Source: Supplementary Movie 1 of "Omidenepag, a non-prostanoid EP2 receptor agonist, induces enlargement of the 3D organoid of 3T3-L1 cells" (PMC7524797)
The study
The authors grow mouse 3T3-L1 preadipocytes as flat (2D) cultures and as round 3D organoids (about 20,000 cells each, in drop culture), turn them into fat cells, and test how drugs used or studied for glaucoma (prostaglandin F2α and the EP2 receptor agonists omidenepag and butaprost, 100 nM each) affect fat formation, extracellular matrix, organoid size and stiffness.

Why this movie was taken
It illustrates the stiffness measurement. One living organoid sits on a 3 mm × 3 mm plate in a microsqueezer (MicroSquisher) with a 406 µm diameter cantilever; the protocol is compression to 50% deformation over 20 s, with force recorded in µN. It is a single view from a microscopic camera; no fluorescent marker is mentioned. Labels in the first frame: S, force sensor; P, compression plate; O, organoid. The organoid's treatment and differentiation state are not stated. No clock or scale bar is seen in the first and last frames, and the frame interval is not given.

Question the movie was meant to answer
How do the plate, the sensor and the organoid move or change shape during the test?

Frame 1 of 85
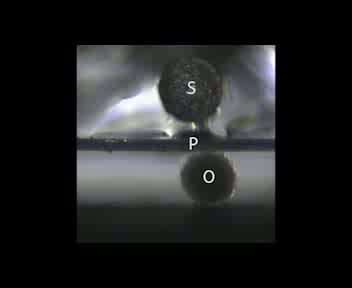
The organoid is a living ball of about 20,000 mouse preadipocyte-lineage cells, held together by cell–cell adhesions and by the matrix the cells deposit around themselves. In other 3T3-L1 and adipose work, that matrix includes collagens and fibronectin, and differentiating cells fill with lipid droplets and remodel both matrix and actin cytoskeleton. Resistance to squeezing therefore reports the whole tissue: matrix, cortical actomyosin, cell packing, lipid and trapped fluid together, rather than any one molecule. The test will press the organoid between the compression plate above and the support below, toward half its height over 20 s, while the sensor side records force. Over such a short time, I would expect mostly passive mechanics, with little time for new matrix synthesis or gene expression.

At this moment the organoid holds its resting shape, or very nearly so: its outline is close to circular, with no obvious flattening or sideways bulge. Its upper pole lies at the plate's lower face, but whether they touch or already share a small load cannot be resolved. The body is dark and opaque, as expected of a thick, densely packed cell mass that blocks light, so individual cells, lipid and differentiation state cannot be read from this view.

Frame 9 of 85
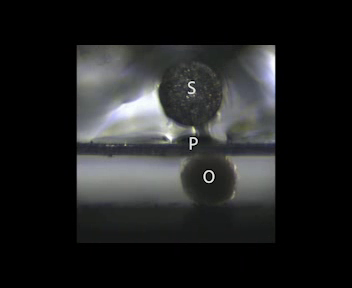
The organoid is now taking its first load, and so far the tissue yields mainly where it is touched. After staying still for most of the interval, the plate makes two quick downward steps at the end, with the sensor moving down alongside it. The organoid's upper pole flattens into a broad contact, so the ball loses somewhat under a tenth of its height while its equator hardly widens.

This fits the early loading of a soft sphere: cells and matrix beneath the plate deform first, contact area grows, and more tissue is recruited to bear load. Material pushed from the pole can fill out the shoulders, so little widening need not mean that fluid has been squeezed out, although slight fluid loss cannot be excluded. Cell–cell adhesions, matrix and cortical actomyosin probably keep the mass together, as its margin stays smooth and unbroken. Nothing here requires an active cellular response, and stiffness cannot be judged without the force trace.

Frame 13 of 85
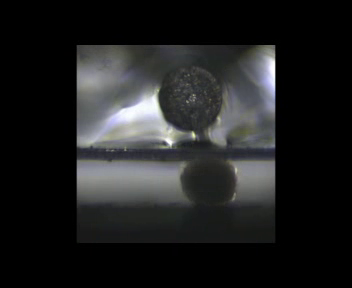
The organoid keeps yielding under the descending plate, and the load now seems to spread deeper into the tissue. It loses roughly another tenth of its height in this interval, leaving it about a fifth shorter than at rest. Its upper contact broadens and its shoulders fill out, turning the ball into a blunt barrel, yet its equator still barely widens. Cells and matrix displaced from beneath the plate are probably packing into the shoulders before the waist must bulge. Some fluid loss or expansion in the unseen depth could also contribute, so constant volume cannot be assumed.

The plate and sensor descend together by nearly the same distance, in small steps with pauses. Because both pause together, the steps more likely reflect the drive or video sampling than sudden tissue yielding. The margin stays continuous, so adhesions and matrix show no visible failure. Tissue resistance is probably rising as contact grows, but the force itself is not visible.

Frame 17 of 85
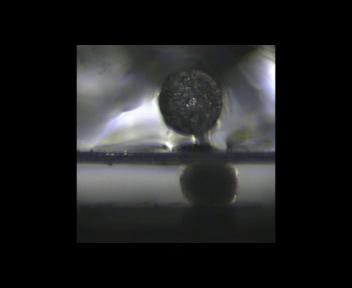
The organoid is now about a quarter shorter than at rest, and its waist may be just starting to give. It loses a further 7% or so of its resting height, while its equator widens by only 2–3%, close to what the blurred margin can resolve. If real, this fits the shoulders having filled, so that cells and matrix are now pushed outward around the waist. Circumferential matrix and cell–cell adhesions would then be stretched and resist the bulge, although fluid loss or unseen expansion in depth could also account for some of the lost height.

The plate and sensor again descend together by nearly equal amounts, in two small steps separated by holds. The organoid keeps its shape during the holds, without visible creep or recoil, but they are probably too brief to judge relaxation. Its margin stays continuous, so the tissue shows no sign of tearing or cell shedding, and passive deformation remains a sufficient explanation.

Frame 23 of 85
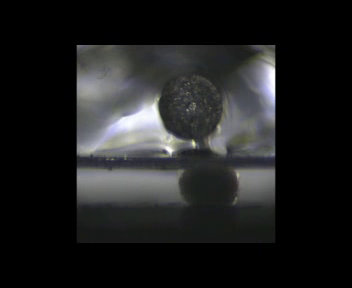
The organoid's waist is now bulging more convincingly, which supports the earlier hint that squeezed tissue has begun moving outward. The tissue is now about a third shorter than at rest, having lost roughly another 8% of its resting height, and its equator has widened by about 3–4% on both sides. If it spreads similarly in depth, this widening would offset much of the lost height, with further filling of the shoulders accounting for some of the rest. Displacement of cells and matrix can therefore explain most of the change, although modest fluid loss remains possible.

The bulge probably puts circumferential matrix, cell–cell adhesions and cortical actomyosin under growing tension, helping the rounded sides hold. The organoid shortens in step with the plate, in about three small increments, without visible creep between them. Plate and sensor move down almost equally, so their spacing shows no measurable sign of rising resistance. The margin stays intact, with no tearing or cell shedding.

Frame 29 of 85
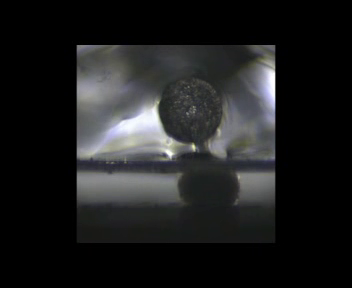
The organoid is still giving way by bulging, and is now a flattened drum roughly 40% shorter than at rest. It loses another 6–7% of its resting height while its equator widens by nearly 4%, again on both sides. If it spreads equally in depth, this widening offsets about two-thirds of the interval's height loss. Broadening contact at the poles supplies most of the rest, because the volume implied by the whole outline does not measurably fall, so fluid loss is possible but not required.

With little rounded tissue left near the poles, cells and matrix are probably being driven outward from a compressed core, stretching the outer matrix and cell–cell adhesions. In other spheroids and soft tissues this tends to stiffen the response, but no force is visible here. The organoid shortens in three small steps, as before, without visible creep between them. Plate and sensor remain nearly in step, and any difference is too small to read as rising load. The smooth, unbroken margin indicates that the tissue still deforms as one cohesive body.

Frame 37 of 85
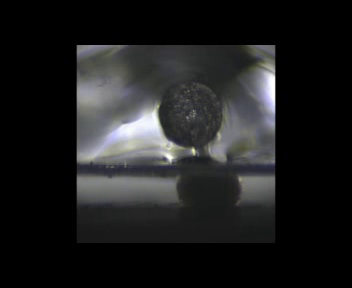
The organoid now yields mainly by spreading at its waist, and it is close to the intended half-height. It loses about another 7% of its resting height, reaching roughly 47% compression, while its equator widens by about 5%, a little faster than before and on both sides. If the tissue spreads equally in depth, this widening offsets most of the lost height, so displacement of nearly incompressible cells and fluid is now a stronger explanation than drainage, although the blurred margin leaves room for some fluid loss.

The sides bow outward between the two contacts, probably because friction or adhesion restrains tissue at the plate and support while the middle moves more freely. Matrix and cell–cell adhesions around the waist should be under their greatest stretch so far, yet the margin stays unbroken. The tissue shortens in small steps without visible recoil. Plate and sensor descend almost equally, so any further rise in load remains unreadable here.

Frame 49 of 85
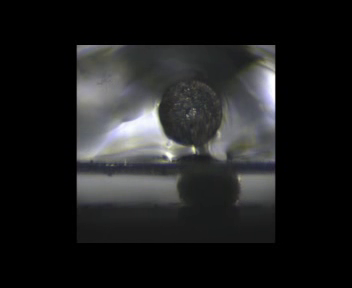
The organoid passes its peak squeeze and begins to spring back, showing that much of its deformation is elastic. It is first pressed to about half its resting height, close to the protocol's target, while its waist widens a further 2–3% to about a fifth wider than at rest. The plate slows almost to a stop before it reverses. By the end the tissue has regained roughly 7% of its resting height from that peak, leaving it about 43% compressed, and its bulging waist has drawn in by about 5% from the peak, ending just over 2% narrower than in the previous frame.

The waist narrows as height returns, so displaced cells and fluid are moving back inward. Stretched matrix, cell–cell adhesions and cortical actomyosin probably supply the recoil, which needs no active contraction. The upper surface shows no visible gap from the rising plate, although adhesion to it could also help pull the tissue up. Plate and sensor retreat together. The margin stays intact at maximum strain, but viscous loss or lasting deformation can be judged only after fuller unloading.

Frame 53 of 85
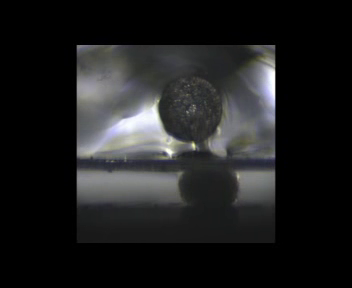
The organoid keeps recovering as the plate lifts, and it is largely retracing the shapes it passed through under loading. It regains about 7–8% of its resting height, leaving it roughly 35% compressed, while its waist draws in by about 4% from both sides. That width is close to the one it had at similar compression on the way down, so any lag or lasting spread is small at this resolution.

The shoulders are rounding again, as cells and fluid probably move from the waist back toward the poles while stretched matrix, adhesions and cortical actomyosin release stored elastic energy. Recovery comes in two small steps matched to the plate, and no gap opens at the upper contact, so the tissue can re-expand at least this fast, possibly helped by adhesion to the plate. Plate and sensor rise together. Similar shape does not exclude viscous loss, because the force could still be lower during unloading.

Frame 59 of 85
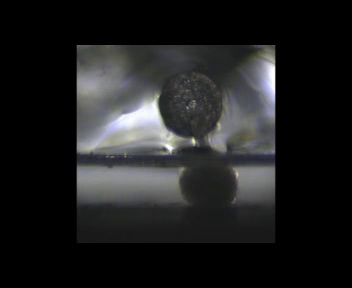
The organoid is recovering the middle part of its squeeze, with its waist and height still returning together. It regains another 7–8% of its resting height, leaving it just under 30% compressed, while its equator narrows by about 3–4% from both sides. The remaining bulge is small, close to what the tissue showed at similar compression during loading, so I see no clear lasting spread so far.

Cells and fluid displaced to the waist are probably moving back toward the poles as stretched matrix, cell–cell adhesions and cortical actomyosin relax. The organoid follows the plate's small steps with no visible gap at the upper contact, so its re-expansion keeps up with the plate. Adhesion to the plate could still be helping. Sensor and plate rise by almost the same distance, so falling load cannot be read from their spacing. The margin stays continuous, with no shed cells or visible damage after the peak strain.

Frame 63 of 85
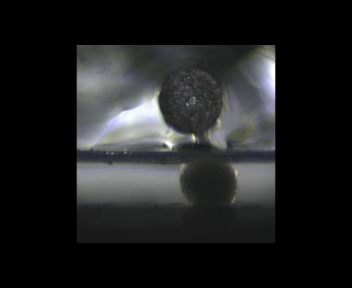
The organoid is entering the last part of its recovery, where rounding of the poles and shoulders increasingly replaces narrowing of the waist. It regains roughly another 7% of its resting height, leaving it about 22% compressed, but its equator draws in by only about 2%, near the limit of the blurred margin. This mirrors loading, when the tissue lost its first fifth of height with little widening, so the mass seems to be retracing its path without a clear lasting bulge.

As contact pressure falls, cells and matrix near the plate are probably re-expanding and the upper contact is shrinking, with the upper shoulders now curving in more beneath the plate. The tissue follows two small plate steps separated by holds and shows no visible gap, so elastic recoil, perhaps aided by adhesion to the plate, still keeps pace. Sensor and plate rise almost equally, leaving the residual load unreadable, and the margin remains intact.

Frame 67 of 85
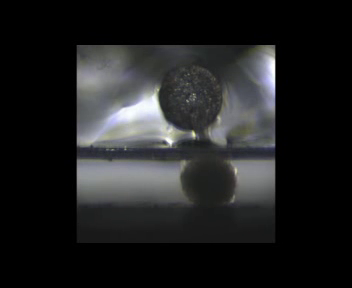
The organoid keeps regaining its round shape, with its poles refilling while its waist draws in slightly. It recovers 6–7% of its resting height, leaving it roughly 16% compressed, while its equator narrows by about 2%, much as in the previous interval. That brings the waist close to its resting width, so nearly all of the bulge has reversed before the poles have finished recovering. This again mirrors loading, when the first height was lost with little widening.

The upper shoulders curve in more steeply, and a paler fringe flanks the dark body just beneath the plate. That fringe could be thin tissue or matrix clinging to the plate, or simply a fluid film or optical edge, so it cannot establish adhesion. No clear gap opens during either of the two small plate steps, so re-expansion still keeps pace. Sensor and plate rise almost equally, giving no readable load, and the margin remains unbroken. Whether the last part of the height returns is still untested.

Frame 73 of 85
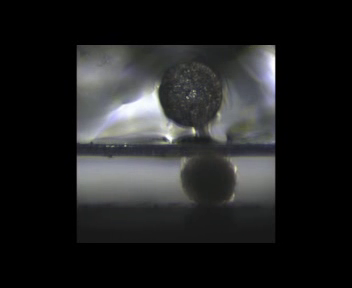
The organoid has now recovered most of its height, and its poles are still filling out while its waist stays put. It regains roughly 7% of its resting height, leaving it only about 9% compressed, with no equatorial narrowing beyond the margin's blur. This retraces the first phase of loading, when flattening was confined mainly to the contacts. Cells and matrix near the poles are probably re-expanding as stored elastic strain is released, with little bulge left to reverse.

The dark shoulders curve further in beneath the plate, while the paler fringe still bridges plate and shoulder on both sides. Its persistence as the shoulders round away fits a clinging fluid film or thin matrix, but an optical edge remains possible. The tissue follows the plate's small steps with no clear gap, so contact or adhesion probably persists. Sensor and plate rise almost equally, so residual force is unreadable. The margin stays unbroken; complete recovery is not yet shown.

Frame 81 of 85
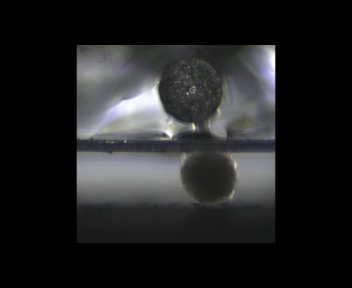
The organoid now seems to be carried upward by the plate, with less of the rise coming from its own re-expansion. Its equator and the bright spots along its margin, including one near the lower pole, rise nearly as far as the plate. If the tissue were simply recoiling from a fixed base, its lower part should hardly move. The lower pole also rounds into view and appears to lift slightly from the support, though the dark edge there hides any remaining contact.

This strengthens the case for adhesion at the upper contact, where the organoid is still broadly flattened and fringed. Sticky matrix proteins or cell-surface contacts could hold it, but a clinging fluid film could too. Plate height therefore no longer measures tissue height: the organoid probably gains only a few percent, and its width is unchanged. Adhesion may now be pulling on the tissue, so small residual flattening cannot be separated from incomplete recovery. The margin stays intact, and plate and sensor again rise nearly together.

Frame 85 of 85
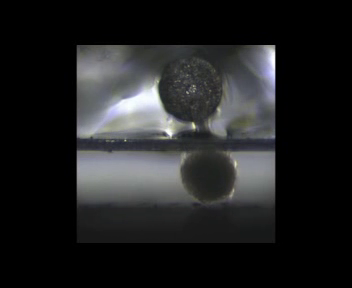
The organoid ends the movie still held against the plate, back to its resting width and nearly its resting height, with its margin intact. It follows one last small plate step, about 2% of its height, then holds its shape without visible creep. The flank and the bright spots along it rise about as far as the plate, supporting adhesion that carries the tissue upward. Its lower pole also rises a little further: it rounds more narrowly and the strip of light beneath it brightens and broadens. The lower pole has therefore probably peeled from most of the support, although a small remaining contact or strand, or a slight stretching of the lower tissue, cannot be excluded.

The near-complete return after roughly 50% compression shows that the tissue deforms largely reversibly on this timescale. Matrix, adhesions and cortical actomyosin probably store much of the strain, while displaced cells and fluid move back. Viscous loss could still be present in the force trace. Because the upper pole never visibly separates, full unloaded recovery and small permanent deformation remain untested.

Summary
The organoid behaves as one soft, cohesive tissue whose cells, matrix, actomyosin and trapped fluid share the load. No clock is shown, so times are frame numbers; loading and unloading each take 20 steps of two frames, so if loading is the protocol's 20 s, each step is probably about 1 s.

The plate stays still through frame 6 and starts down at frame 7. The organoid first flattens at its pole and fills its shoulders, losing about a fifth of its height by frame 13 with little widening. From about frames 17–23 the waist bulges, and by frame 45 the tissue reaches about half its resting height, roughly 20% wider at the equator. Plate and sensor slow together on the way down, so the drive can explain it. The plate reverses at frame 47. By frames 63–67 most of the bulge has gone, and through frame 85 the poles refill until height and width are nearly restored. The margin never visibly tears.

Passive elastic recoil, probably from stretched matrix, adhesions and cortical actomyosin, explains this without active contraction. Late in unloading (clearest in frames 77–85) the organoid stays attached to the plate and is partly carried upward.

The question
The movie answers the question of movement and shape clearly, but the question of stiffness not at all. The plate descends and returns to its starting height (frames 1, 45 and 85). The sensor travels with it by almost the same distance, and their spacing gives no reliable sign of load. The organoid goes from near-spherical (frame 1) to a bulging barrel (frame 23), is flattened to about half height at frame 45, and rounds up again (frames 67 and 85). Its upper pole remains flattened against the plate at the end, so fully unloaded recovery is untested. Force, treatment and differentiation state cannot be read, and one organoid cannot show drug effects.

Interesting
1. The organoid stays attached to the plate while unloading. At matched plate height, its waist sits about 3% of its height higher in frame 79 than in frame 7, and light opens beneath its lower pole by frame 85. Matrix or cell adhesion, or a fluid film, could do this. I am fairly sure of attachment, unsure of cause. Test with a non-adhesive plate coating, look for negative force, and lift the plate fully clear.

2. The tissue yields in two stages, poles first and waist later, and reverses that order with waist widths agreeing within about 2% at matched plate heights. Stiffness may therefore depend on the strain range chosen. I am confident of the shapes, but contact geometry alone could explain them: compressed heart-cell spheroids follow the force law of a simple elastic sphere up to a critical indentation (PMC8313529). Compare force curves with gel beads, and after collagenase or actomyosin inhibition.

3. Widening roughly matches lost height: if the organoid is round in depth, its outline implies a volume at peak squeeze within about 0–7% of the starting one. That suggests displacement of nearly incompressible tissue rather than drainage. Confidence is moderate, because depth is unseen and margins are blurred. Test with a second orthogonal camera, and with slower compression and long holds to reveal fluid loss and relaxation.

